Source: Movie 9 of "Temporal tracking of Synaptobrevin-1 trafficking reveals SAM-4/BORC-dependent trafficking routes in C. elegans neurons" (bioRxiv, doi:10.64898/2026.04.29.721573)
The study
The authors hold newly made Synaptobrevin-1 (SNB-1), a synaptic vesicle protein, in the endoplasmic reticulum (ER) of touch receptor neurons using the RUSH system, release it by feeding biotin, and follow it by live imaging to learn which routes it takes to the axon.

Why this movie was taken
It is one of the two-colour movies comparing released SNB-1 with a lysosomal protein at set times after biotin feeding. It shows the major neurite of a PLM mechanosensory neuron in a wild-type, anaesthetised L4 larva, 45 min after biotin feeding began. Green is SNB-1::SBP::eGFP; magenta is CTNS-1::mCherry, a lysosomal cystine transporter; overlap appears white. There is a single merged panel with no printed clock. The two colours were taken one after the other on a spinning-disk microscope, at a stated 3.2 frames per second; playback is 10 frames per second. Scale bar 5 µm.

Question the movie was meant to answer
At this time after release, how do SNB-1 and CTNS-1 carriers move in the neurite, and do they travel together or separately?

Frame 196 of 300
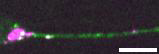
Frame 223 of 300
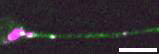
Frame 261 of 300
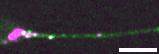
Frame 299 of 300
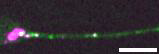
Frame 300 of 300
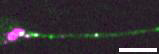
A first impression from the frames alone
A lysosomal carrier appears to gain SNB-1 within the neurite and then moves with it. Seen: the punctum is CTNS-1-biased from frame 1 to about 250, even in SNB-1-poor stretches. It passes an SNB-1 spot inward around frames 229-232 without change, then returns to it around 254-258. No separate SNB-1 spot is left, and both signals then reverse together. A second SNB-1-only spot runs outward and reaches the punctum near frame 280. By 299-300 the punctum is compact and nearly white. Known: sharing of synaptic vesicle and lysosomal carriers is usually placed at or near cell-body exit and followed by sorting. Inference: composition may also change en route, by fusion, kiss-and-run or stable tethering, with separate SNB-1 carriers feeding a lysosome-related one. Two successive encounters with rising SNB-1 signal are harder to explain as a single overlap. This is one organelle, with sequential exposure and limited resolution.

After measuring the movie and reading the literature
Lysosomal carrier picks up SNB-1 in the axon
In one worm neuron, a lysosome-type carrier met the same spot of newly made synaptic vesicle protein five times, left it behind four times, and then took it up once and moved along the axon with it.

Fusion cannot be tested in this file, and the event was seen once, in one neuron. What follows is limited to that.

At 45 minutes after release from the ER, a carrier marked by the lysosomal protein CTNS-1 wanders along the proximal PLM neurite with almost no SNB-1 above the local neurite. A separate SNB-1 spot can be followed over the same period. They come within four pixels five times. In four, at frames 19-28, 81-85, 229 and 233-235, the spot is left behind (the last two may be one crossing). At 81-84 they look like one white body and then part. Overlap alone is therefore not union.

The fifth contact, at 254-258, ends differently. SNB-1 on the carrier rises from 88±94 to 903±50, or from 72±68 to 1,006-1,207 with a second baseline. The same step measure at every frame before 235 never exceeds 553, against 877 here. The gain matches the lone spot to within about 30%, and no peak remains at its site. Both colours then move 1.7 µm inward and 0.8 µm outward together.

Some measurements cut the other way. CTNS-1 rises too, by 6-25% depending on baseline, far too little to explain a tenfold rise. Green lies 0.14 µm distal of magenta in frames 287-290, and green is wider than magenta at first, as two adjacent bodies would be; both differences nearly vanish by the end. The claimed second gain at 280 is not upheld: a fast SNB-1 spot does arrive, but the clear rise comes at 291-300, from an unknown source.

I judge lasting association about 80% likely, with tether slightly ahead of fusion (45% and 35%), and chance overlap about 15%.

The one comparable movie, at 20 minutes, gives no clear repeat. Its bright CTNS-1 puncta gain nothing lasting. A dim one shows a rise that cannot be told from a static SNB-1 patch beneath it.

The preprint names fusion of SNB-1 vesicles with a CTNS-1 compartment as a possibility and leaves it for future work. Its neurite figure shows co-migration only, and its axonal scoring counts overlapping lines, not gains. The nearest paper opened reports LAMP carriers fusing with axonal lysosomes in rat neurons and synaptic protein separating from LAMP. What is left as new is one SNB-1 carrier joining a lysosomal carrier in the axon after contacts that failed. The authors' raw channels and other 45-minute recordings could show how often this happens.

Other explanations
1) Chance overlap of unconnected carriers: about 15%. For: 4 of 5 approaches separated; the overlap at 81-85 lasted about 5 frames. Against: three joint changes of position over 42 frames, none left behind.
2) Background, focus or display change: under 5% for the whole step. For: CTNS-1 rises 6-25% at the same time. Against: that cannot give a roughly tenfold SNB-1 rise; CTNS-1 falls when SNB-1 is highest; the bright proximal punctum shows no step (3168 to 2934, near saturation).
3) Red-to-green bleed-through: under 2%. CTNS-1 about 1850 gave SNB-1 about 88 before contact.
4) The spot bleaches or disperses as the punctum arrives: under 5%; it was stable for 250 frames.
5) GFP de-quenching by a pH rise: under 5% for step one, since the neighbour is lost at once; untested for the late rise.
6) A shared trap: possible near x=99, not during the joint 1.7 µm run.

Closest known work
Nearest opened: PMC11868546 (at search terms). RUSH-LAMP in rat hippocampal axons: biosynthetic LAMP fuses with axonal lysosomes; LAMP2A and SYT1 travel together at 1 h and separate by 4 h, suggested to be before that fusion. Same: timed release, carriers joining lysosomes in the axon. Left as new: one SNB-1 carrier joining, not leaving, a CTNS-1 carrier, after failed contacts.
PMC11081264 (in part): same laboratory and neuron; SV-lysosome carriers, sharing proposed to start at the Golgi with sorting by LRK-1 and AP-3; no en-route gain in the parts read.
PMC7478246 (at search terms): rat axons, about 5-25% of SV-protein vesicles carry LAMP1; mostly separate transport; no joining event in the parts read.
PMC9152131, PMC9894587 (abstract openings only): Hrs transport and SV protein degradation; RUSH of synaptobrevin 2 and synaptotagmin 1.

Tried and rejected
Rejected for the first step: drift, repeated frames, bleed-through, whole-field brightening; placebo steps are smaller. Not upheld: a clean second step at 280. Too noisy: total SNB-1 in x 83-110 stays near 7,200 across step one and reaches 7,929 at the end, so the late rise has no source. Undecided: Movie 8 dim punctum; the fixed-position baseline failed there. Width comparison does not settle tether against fusion. The proximal punctum after 288 is crowded and saturated and was not used.

